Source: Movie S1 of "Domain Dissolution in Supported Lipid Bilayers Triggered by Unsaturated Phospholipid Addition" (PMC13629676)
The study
The authors burst giant vesicles on glass to make flat supported lipid bilayer (SLB) patches, add liposomes of defined composition, and test how this affects the membrane's liquid-ordered (Lo) and liquid-disordered (Ld) phases. This is a synthetic system with no cells.

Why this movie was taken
It tests liposomes whose composition differs from the patch. The patch is DOPC/DPPC/cholesterol 2:2:1; 100 µL of unlabelled 0.1 mg/mL DOPC liposomes is added to the chamber. Left panel (TRITC, red): TR-DHPE, marking the Ld phase. Middle (FITC, green): TF-Chol, marking the Lo phase. Right: overlay. The liposomes carry no dye. Wide-field fluorescence, 100× objective. The printed clock runs from 00:00:00 to 00:14:00 (read as 14 min; 421 frames, so about 2 s apart). The text describes this experiment to 1200 s, and similar movies use other patch compositions, so the match is not certain. The exact moment of addition is not printed. Scale bar 5 µm.

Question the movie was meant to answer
What happens to the patch and to its Lo and Ld domains after DOPC liposomes are added, and when?

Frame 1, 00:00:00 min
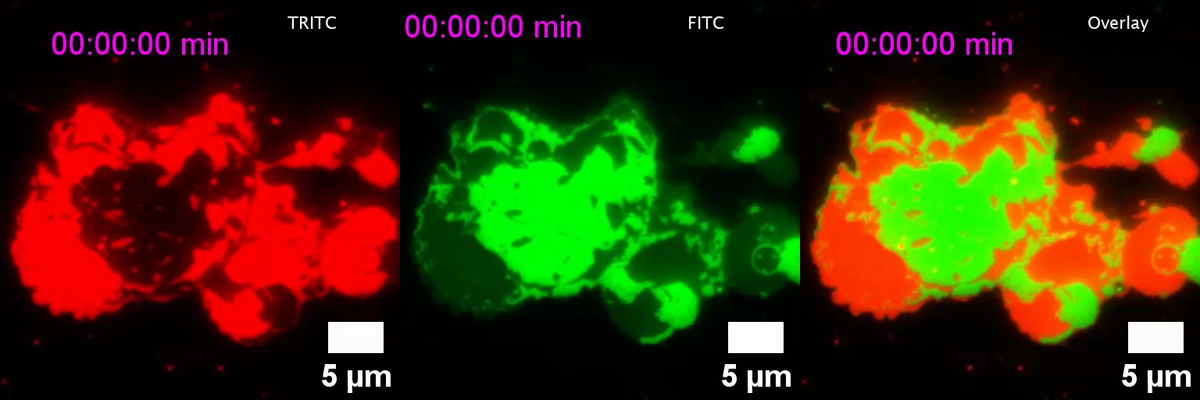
This is a synthetic membrane: giant vesicles have burst on glass and left single bilayer patches of DOPC, DPPC and cholesterol, whose lipids can diffuse sideways but stop at the patch edge. Saturated DPPC packs with cholesterol into a liquid-ordered (Lo) phase, while unsaturated DOPC dominates the liquid-disordered (Ld) phase. Here the two phases clearly coexist: a large Lo domain, rich in TF-Chol and nearly free of TR-DHPE, lies within a broad Ld region where TF-Chol is weak but not absent.

In a free vesicle, line tension would round these boundaries. Here they are jagged, with thin Lo strands and small Ld islands inside the Lo domain, so contact with the glass probably pins them or slows their coarsening. Several smaller two-phase patches abut the main one, and a ring-marked round one may hold an incompletely flattened vesicle.

The experiment asks what DOPC liposomes do to this balance. If they fuse, they should add Ld lipid, spread the patch over the glass, and dilute DPPC and cholesterol until Lo shrinks or dissolves. Being dye-free, they would show only through dilution and redistribution of the patch's dyes. The unlabelled surroundings look like bare glass, but dye-free bilayer there would be equally dark. One frame shows no response yet.

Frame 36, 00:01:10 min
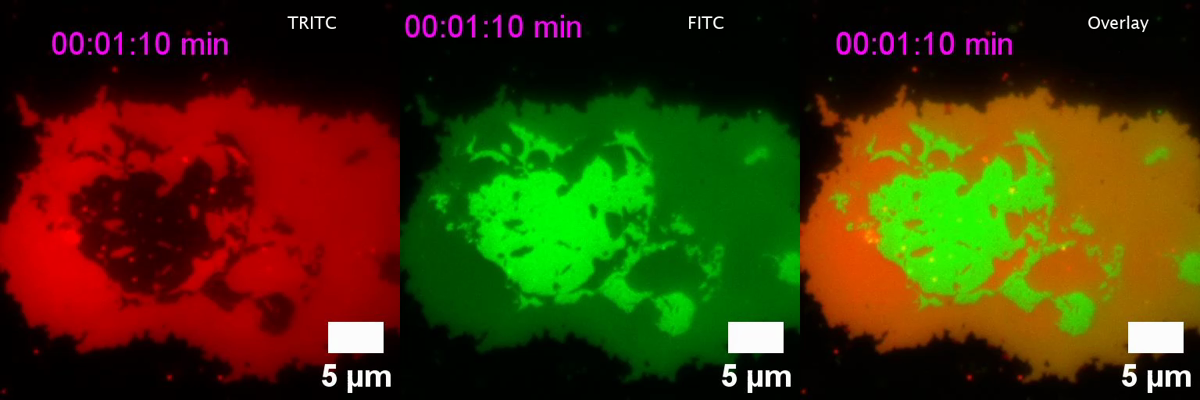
The patch is taking up lipid and spreading as a fluid Ld sheet. After little change at 12 s, its edges turn ragged by about 20 s; by about 48 s the neighbouring patches have merged and only specks remain of the gaps between them. TR-DHPE dims as the area grows, which fits unlabelled DOPC from fusing liposomes rather than simple stretching or flattening of stored membrane; much of Ld starts at the display's ceiling, so the first dimming is hidden. The sharp, jagged front suggests growth over bare glass with local pinning; dye diffusing into existing dark bilayer should give a smoother gradient. The left Ld region stays richer in TR-DHPE, so mixing lags behind lipid addition.

Lo domains hold their positions while Ld spreads around them, but the thin strands, the ring and the small isolated domain erode first, as their high perimeter would predict. The ring was therefore probably a thin Lo rim, not a vesicle. TF-Chol rises in Ld despite dilution, even on the left where no gap was filled. Cholesterol may be leaving Lo, but the dye may also shine brighter as it and TR-DHPE thin out, because such dyes quench at high density in supported bilayers (PMC11427787). The large Lo core survives.

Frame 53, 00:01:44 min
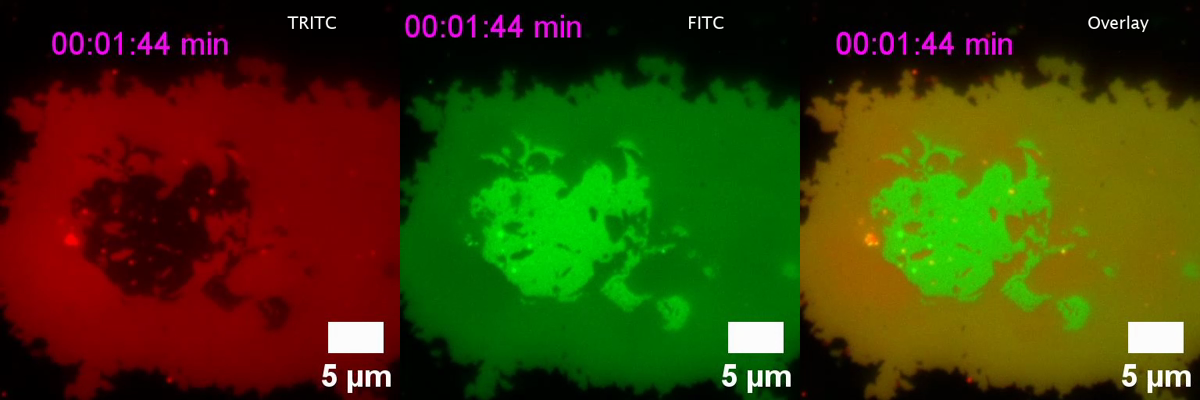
The patch is still gaining lipid, and the two phases are becoming more alike. TF-Chol falls by about 15% in the large Lo core while rising in the surrounding Ld sheet, so the core's excess over Ld shrinks by about a third; a simple rescaling of brightness would not easily do this. Cholesterol moving from Lo into Ld as DOPC enters would explain both, but it cannot be the whole story: total TF-Chol signal in view rises by about a tenth between 1:20 and 1:50 although the liposomes carry no dye. TF-Chol probably also brightens as dilution relieves quenching, by itself or by energy transfer to TR-DHPE, or some enters from beyond the field. TR-DHPE keeps dimming, mainly by dilution, and its excess on the left largely evens out as lateral mixing catches up.

The margin advances partly in jumps: faint TR-DHPE-positive pieces flank it, and dim lobes appear at the upper edge within seconds. This amends my bare-glass reading: liposomes probably also form dark bilayer patches that fill with dye once they join.

Small Lo domains at both flanks dissolve, and the lower fragments shrink. The core nearly keeps its outline, losing about a tenth of its area. A TR-DHPE-rich cluster beside it does not disperse, perhaps attached, unflattened membrane.

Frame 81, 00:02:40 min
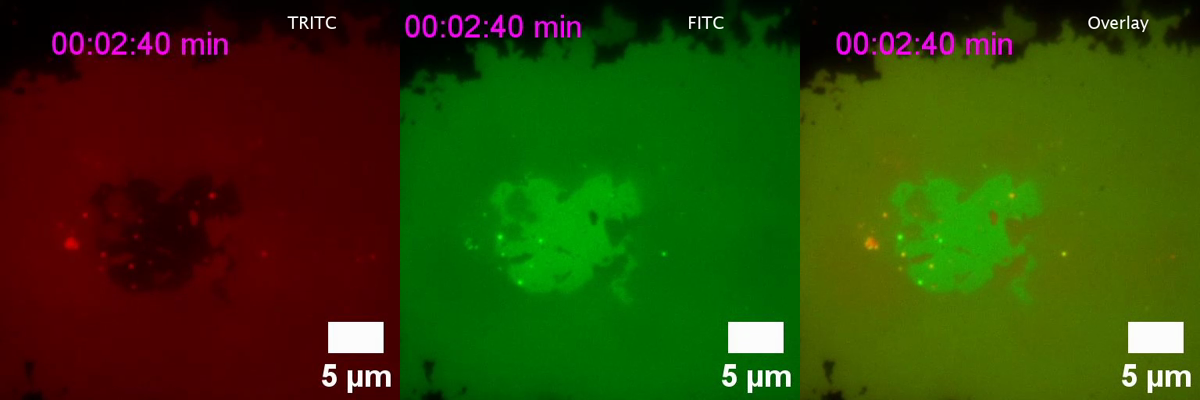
The Lo phase is now dissolving outright, as DOPC keeps entering and the membrane composition probably moves toward the one-phase Ld region. The thin strands above the core are reduced to specks by about 2:20 and the round lower fragment is almost gone by 2:30; the elongated fragment beside the core is shrunken and dimmer. They fade roughly in place instead of migrating into the core, which favours loss of DPPC and cholesterol to the surrounding Ld sheet over coalescence.

The core, which earlier nearly kept its outline, now loses about a quarter of its area: its margins retreat and the Ld gap at its upper left widens. Its TF-Chol excess falls sharply, while TF-Chol in Ld stays nearly level although TR-DHPE there drops by more than a third. TF-Chol released from Lo and relief of its quenching by TR-DHPE or by itself probably both offset dilution. Bleaching plays only a small part in the TR-DHPE loss, since fixed puncta dim much less than the sheet.

The Ld sheet has spread beyond most of the field, leaving gaps mainly along the top. TR-DHPE-rich puncta and the lateral cluster persist, consistent with membrane poorly connected to the sheet.

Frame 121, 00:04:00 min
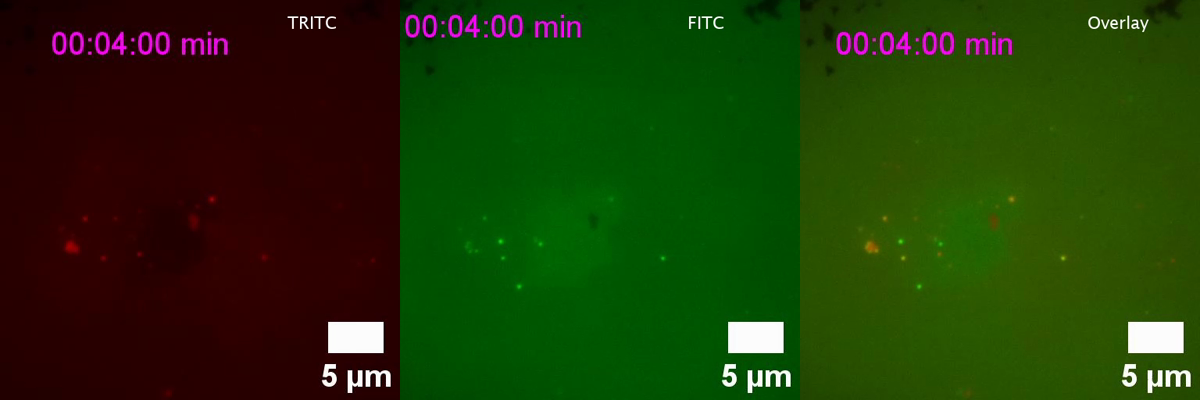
The Lo core is nearing complete dissolution as the enlarging Ld sheet takes up its DPPC and cholesterol. The upper-left lobe disappears by about 3:06 and the lower margin retreats by about 3:20; the remainder then fades in place. By 4:00 only a faint, soft-edged area still holds slightly more TF-Chol and less TR-DHPE than its surroundings. Loss of contrast as well as area suggests that the two phases are becoming alike, although subresolution Lo fragments could look similar.

TF-Chol in Ld now falls too, so whatever held it up earlier, release from Lo or relief of quenching, no longer offsets dilution. Fixed puncta dim far less than the sheet, so bleaching contributes little. The sheet keeps spreading, reducing the upper gaps to small remnants.

One Ld island within the core stays about twice as rich in TR-DHPE as the outer sheet and poorer in TF-Chol, although it too has dimmed to about half. Rather than ordinary connected Ld, it is probably a largely cut-off remnant of the original membrane that exchanges only slowly with the sheet.

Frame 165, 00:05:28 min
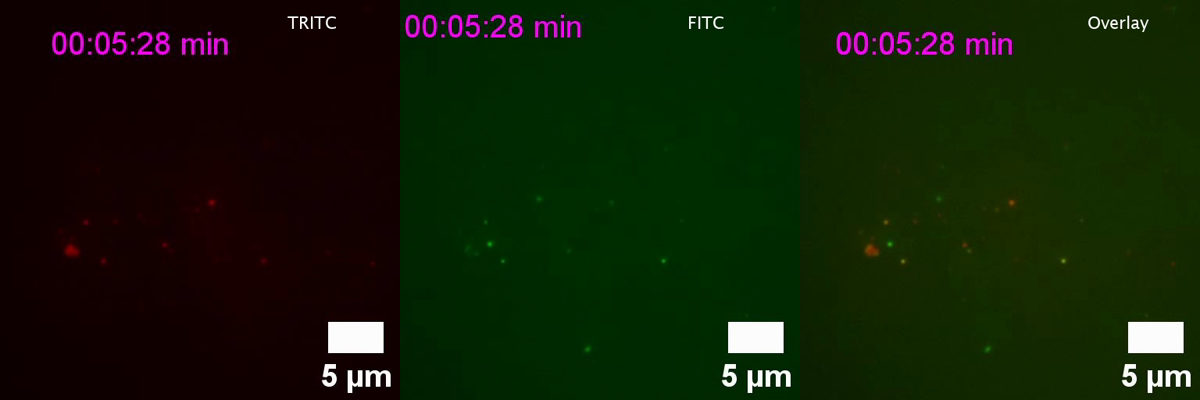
The membrane has lost its last visible Lo domain and now appears as a single mixed fluid phase, as expected once DOPC dilutes DPPC and cholesterol past the miscibility boundary. The core shrinks and loses contrast in both dyes until about 4:44, is barely detectable at 4:58 and cannot be distinguished by 5:14; Lo domains below optical resolution remain possible.

The TR-DHPE-rich Ld island opens as the core fades. From about 4:40 its brightness falls quickly, and between about 4:56 and 5:20 it is replaced by a broad, faint TR-DHPE halo that merges with the sheet. This supports the cut-off reading and suggests the barrier was the surrounding Lo: as it dissolved, the trapped dye could spread.

The sheet closes its last gaps by about 4:30. TR-DHPE and TF-Chol both roughly halve from 4:00, while most fixed puncta stay almost as bright, so dilution beyond the field, not bleaching, remains the main cause.

The TR-DHPE-rich cluster stays fixed, but several puncta, rich in either dye, shift by micrometres. These are probably vesicles or aggregates loosely held on the fluid bilayer, not remaining Lo domains.

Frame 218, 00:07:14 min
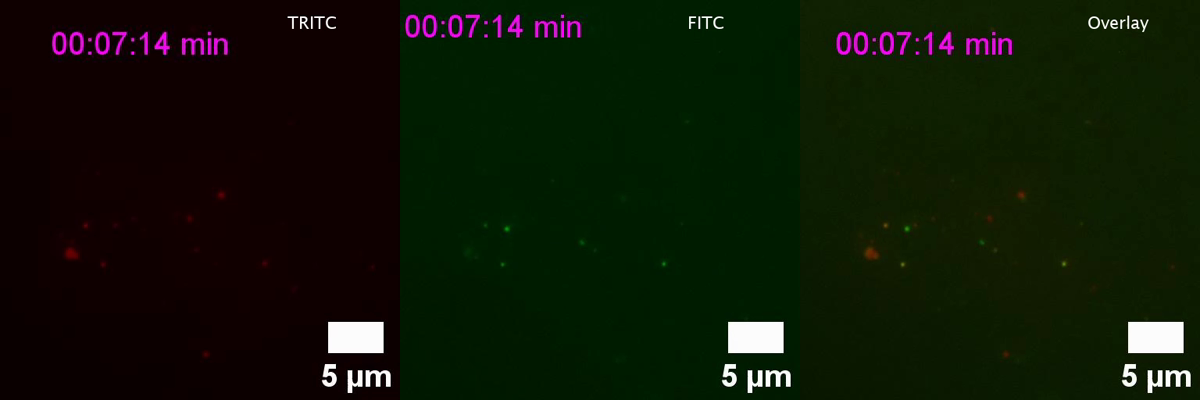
The membrane stays a single mixed phase. No Lo domain reappears in either dye, so for nearly two minutes nothing visible reverses the dissolution, as expected if DOPC has moved the composition well past the miscibility boundary. Domains below optical resolution still can't be excluded. Both dyes continue to fade, but more slowly, without new edges or patches. TF-Chol in the sheet loses about 30% while fixed TF-Chol puncta stay nearly constant, so dyed lipid is probably still spreading beyond the field. The smaller TR-DHPE loss resembles that of the fixed puncta and can't be separated from bleaching.

The remaining activity is in the puncta. The TR-DHPE-rich cluster and several nearby puncta hold their relative positions, whereas a TF-Chol-rich punctum beside the cluster wanders back and forth before ending about 2 µm away. TR-DHPE-rich puncta move too: one enters from below, and a bright one that had held its site for minutes abruptly detaches at about 7:10 and then moves 2–3 µm within 2 s. A vesicle or aggregate tethered to the bilayer or glass, whose tether lets go, would explain this sudden release.

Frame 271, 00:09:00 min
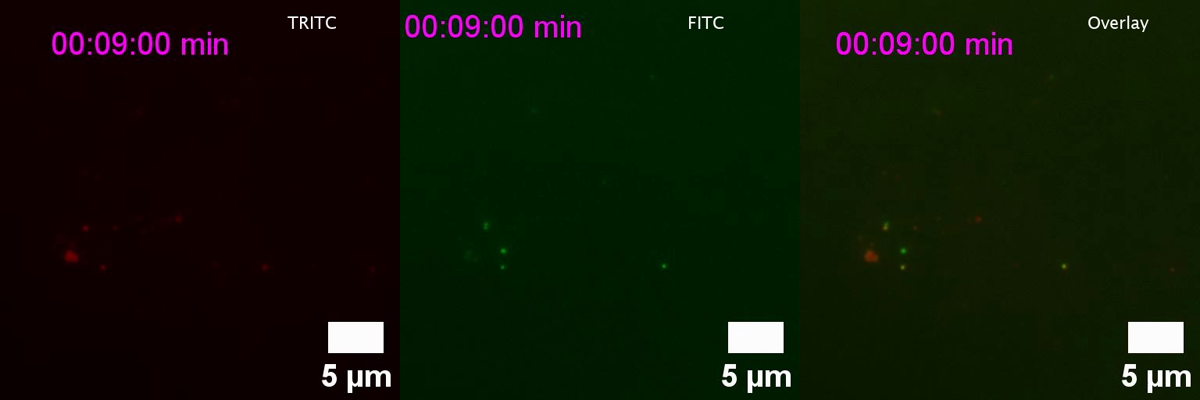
The membrane remains one mixed phase. Neither dye reveals a new domain or edge, and the sheet has stopped dimming: both dyes are as bright at 9:00 as at 7:14. This fits a system settled in the one-phase region with little net dilution or bleaching, although nanoscale domains can't be excluded.

Only the puncta rearrange. The TR-DHPE punctum that broke loose keeps moving 2–3 µm every 2 s, far faster than the other puncta, and is lost from view after 7:18, probably by leaving the focal plane or mixing with others. Another TR-DHPE punctum below settles at about 7:24, holds exactly one site for about a minute and is gone by 8:30, which strengthens the case for intermittent tethering. The bright TF-Chol punctum beside the cluster shifts slightly away, then creeps about 2.5 µm toward a fixed neighbour between 7:50 and 9:00. A fainter one wanders leftward and probably ends beside the fixed mixed-dye punctum near the cluster; their overlap doesn't show fusion. Their slow, in-focus movement suggests vesicles or aggregates held close to the membrane, since free ones would probably leave the focal plane. The cluster and several other puncta stay fixed, probably held by the glass or bilayer defects.

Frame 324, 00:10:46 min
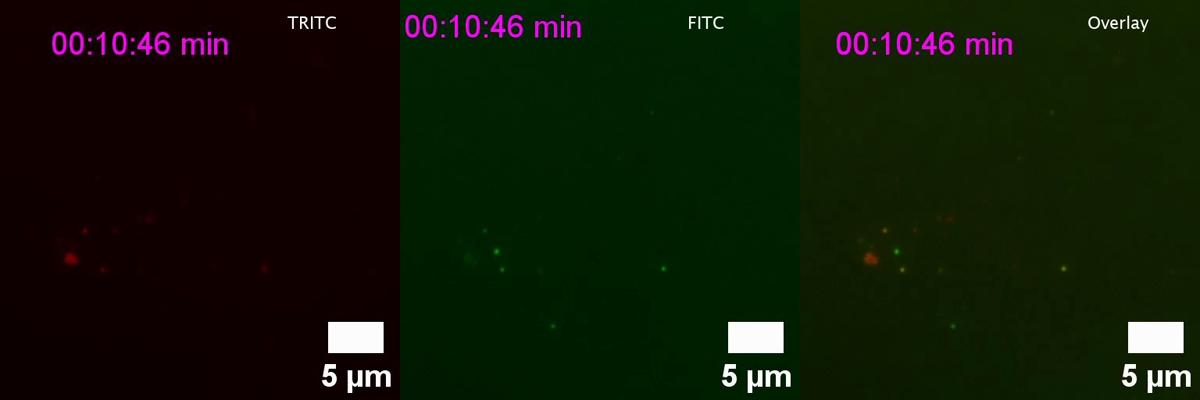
The membrane stays in its single mixed phase: neither dye shows a domain or edge. The sheet no longer dims but brightens by about 8% in both dyes, while fixed puncta do not brighten consistently. Bleaching or further dilution can't do that; dyed lipid is probably returning as the sheet mixes with labelled membrane outside the field, although slow defocus or stray light is possible.

The puncta supply the other motion. A TR-DHPE-rich punctum wanders about 1 µm every 2 s, roughly 0.1 µm²/s if it is one particle, well below what is typical for a free 100 nm vesicle in water, so attachment to the surface is more likely. The bright TF-Chol punctum, which had been creeping toward its fixed neighbour, moves about ten times more slowly still and stays within about 1.5 µm, as if loosely tethered.

The mixed-dye punctum near the cluster loses its extra TF-Chol within seconds of 9:00 as its TF-Chol visitor moves off. This visitor can be followed almost continuously as it passes the cluster and wanders several micrometres away, so the two only overlapped and never fused. Another TF-Chol punctum moves near the lower edge of the field and is gone by about 10:34, so particles outside the field probably still carry patch dye.

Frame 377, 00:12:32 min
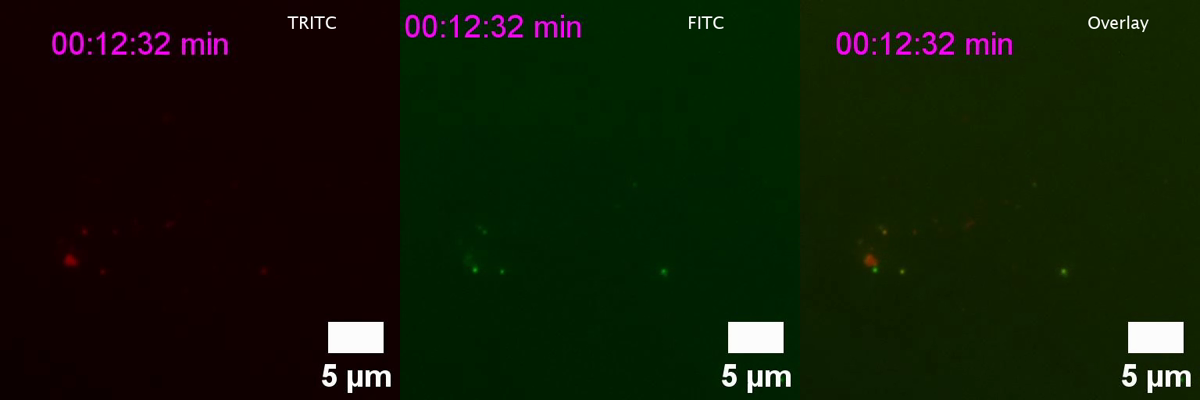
The membrane stays a single mixed phase: neither dye shows a new domain or edge. The sheet goes on brightening slowly, mainly in TF-Chol, by about 9%, while fixed puncta hold level or dim, which again fits labelled lipid mixing in from outside the field. Nearly seven and a half minutes after the last Lo domain vanished, the mixed state looks stable, at least above optical resolution.

Only the puncta move. The bright TF-Chol punctum leaves the spot where it had jittered, overlaps its fixed neighbour at 11:40, then emerges on the other side and ends beside the TR-DHPE-rich cluster by 12:32. The loose tether I proposed was therefore temporary, and this encounter was contact or overlap without fusion. The TF-Chol visitor I had followed away from the cluster keeps moving below it and travels about 10 µm before reaching a fixed mixed-dye punctum at 12:32, which then looks brighter in TF-Chol, so the two probably overlap. If each is one particle, the visitor diffuses at roughly 0.2 µm²/s and the wandering TR-DHPE punctum at about 0.1, still slow for free 100 nm vesicles, probably reflecting differing attachment to the surface.

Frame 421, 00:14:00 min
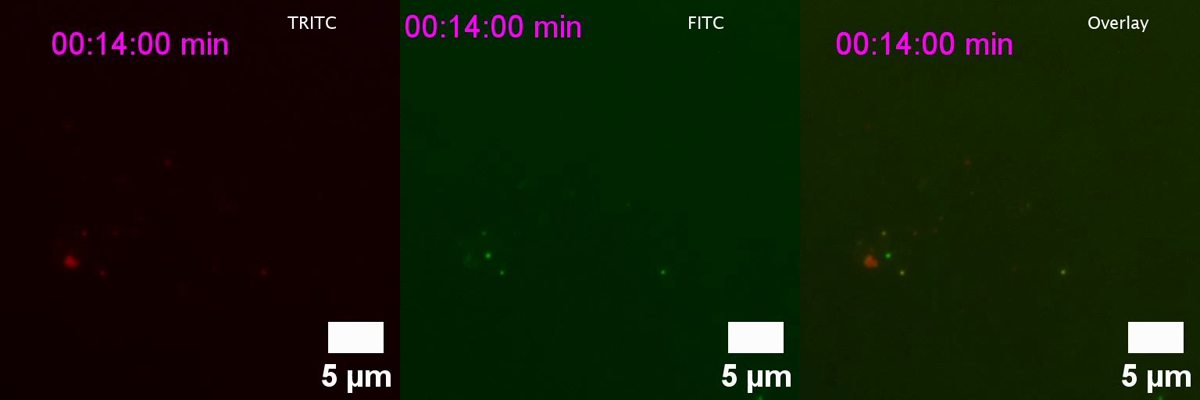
The membrane ends the recording in its single mixed phase: neither dye shows a new domain or edge, so mixing has persisted for nearly nine minutes since the last visible Lo domain vanished. Overall, this supports DOPC entry spreading the patch from about 0:20 and dissolving Lo by about 5:14, though sub-resolution domains can't be excluded. Since 9:00 the sheet has brightened by about 20% in TF-Chol and 15% in TR-DHPE, so dyed lipid is probably still evening out between this field and its surroundings, without bringing Lo back.

The puncta still move without affecting the sheet. The TF-Chol visitor leaves the fixed mixed-dye punctum within 2 s, and that punctum returns to its earlier brightness at once, so the two only overlapped at 12:32. The visitor wanders away and is last seen at about 13:20 near the edge of the field. The bright TF-Chol punctum moves 1–2 µm at a time between the cluster and its fixed neighbour, again as if loosely tethered, and remains much slower than the others.

The TR-DHPE punctum now diffuses at roughly 0.2 µm²/s if it is one particle, matching the visitor. The earlier 0.1 versus 0.2 contrast between these two therefore need not reflect a lasting difference in attachment; changing tethering could explain it.

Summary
Single bilayer patches of DOPC, DPPC and cholesterol lie on glass, split into a TF-Chol-rich Lo phase and a TR-DHPE-rich Ld phase. At 0:00 a large, jagged Lo core sits within Ld. From about 0:20 the patch edges advance, and by about 0:48 neighbouring patches have merged; TR-DHPE dims as area grows, which fits unlabelled DOPC joining from liposomes. By 1:44 TF-Chol is falling in the core and rising in Ld; cholesterol is probably leaving Lo, but TF-Chol also seems to brighten as the dyes are diluted. Thin strands and small domains dissolve first, largely in place, and by 2:40 the core is retreating too. The sheet closes its last gaps by about 4:30, a trapped Ld island spills its TR-DHPE from about 4:40, and the core is indistinguishable by 5:14. DOPC has probably diluted DPPC and cholesterol past the miscibility boundary, leaving one mixed, Ld-like phase. Dimming until then is mostly dilution, since fixed puncta fade far less than the sheet. The sheet levels off after about 7:14 and brightens slowly from 9:00, probably as labelled lipid mixes in from outside the field. No domain reappears by 14:00; otherwise only puncta move, some apparently tethered intermittently.

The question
The patch spreads into a sheet larger than the field, and its Lo domains dissolve until one visible phase remains. Spreading is evident by about 0:20, small Lo domains erode by 1:10, the core loses about a third of its area by 2:40, is faint at 4:00 and gone by 5:14; frames from 5:28 to 14:00 show no return. The movie answers clearly what happens to the visible domains and when on the printed clock. It answers the cause only partly: the addition time is not printed and the liposomes are dark, so DOPC fusion is inferred. A companion movie, apparently with liposomes matching the patch, keeps both phases for 20 min while the patch grows, so growth and illumination alone probably do not dissolve Lo. Nanoscale domains and final area remain unresolved.

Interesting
1. Total TF-Chol signal in view rises by about a tenth from 1:20 to 1:50, although no TF-Chol is added. Relief of quenching, by TF-Chol itself or by energy transfer to TR-DHPE, is probably part of it, so the rise in Ld overstates cholesterol leaving Lo; inflow from beyond the field may add. Both dye families self-quench in supported bilayers (PMC11427787). Fairly sure of the rise, moderately of the cause. Test: repeat without TR-DHPE, or measure TF-Chol lifetime.

2. A TR-DHPE-rich Ld island inside the core is still twice as bright as the sheet at 4:00, then spills its dye as a faint halo between about 4:40 and 5:20 while the core dissolves. The surrounding Lo may slow dye exchange, so trapped Ld mixes late. Fairly sure. Test: photobleach the island before and after Lo dissolves.

3. The margin advances partly in jumps, with faint lobes appearing within seconds around 1:44. Liposomes may form dark bilayer patches nearby that fill with dye on joining, besides fusing into the patch. Moderately sure; fast spreading over bare glass could look similar. Test: give the liposomes a third dye and image by TIRF.

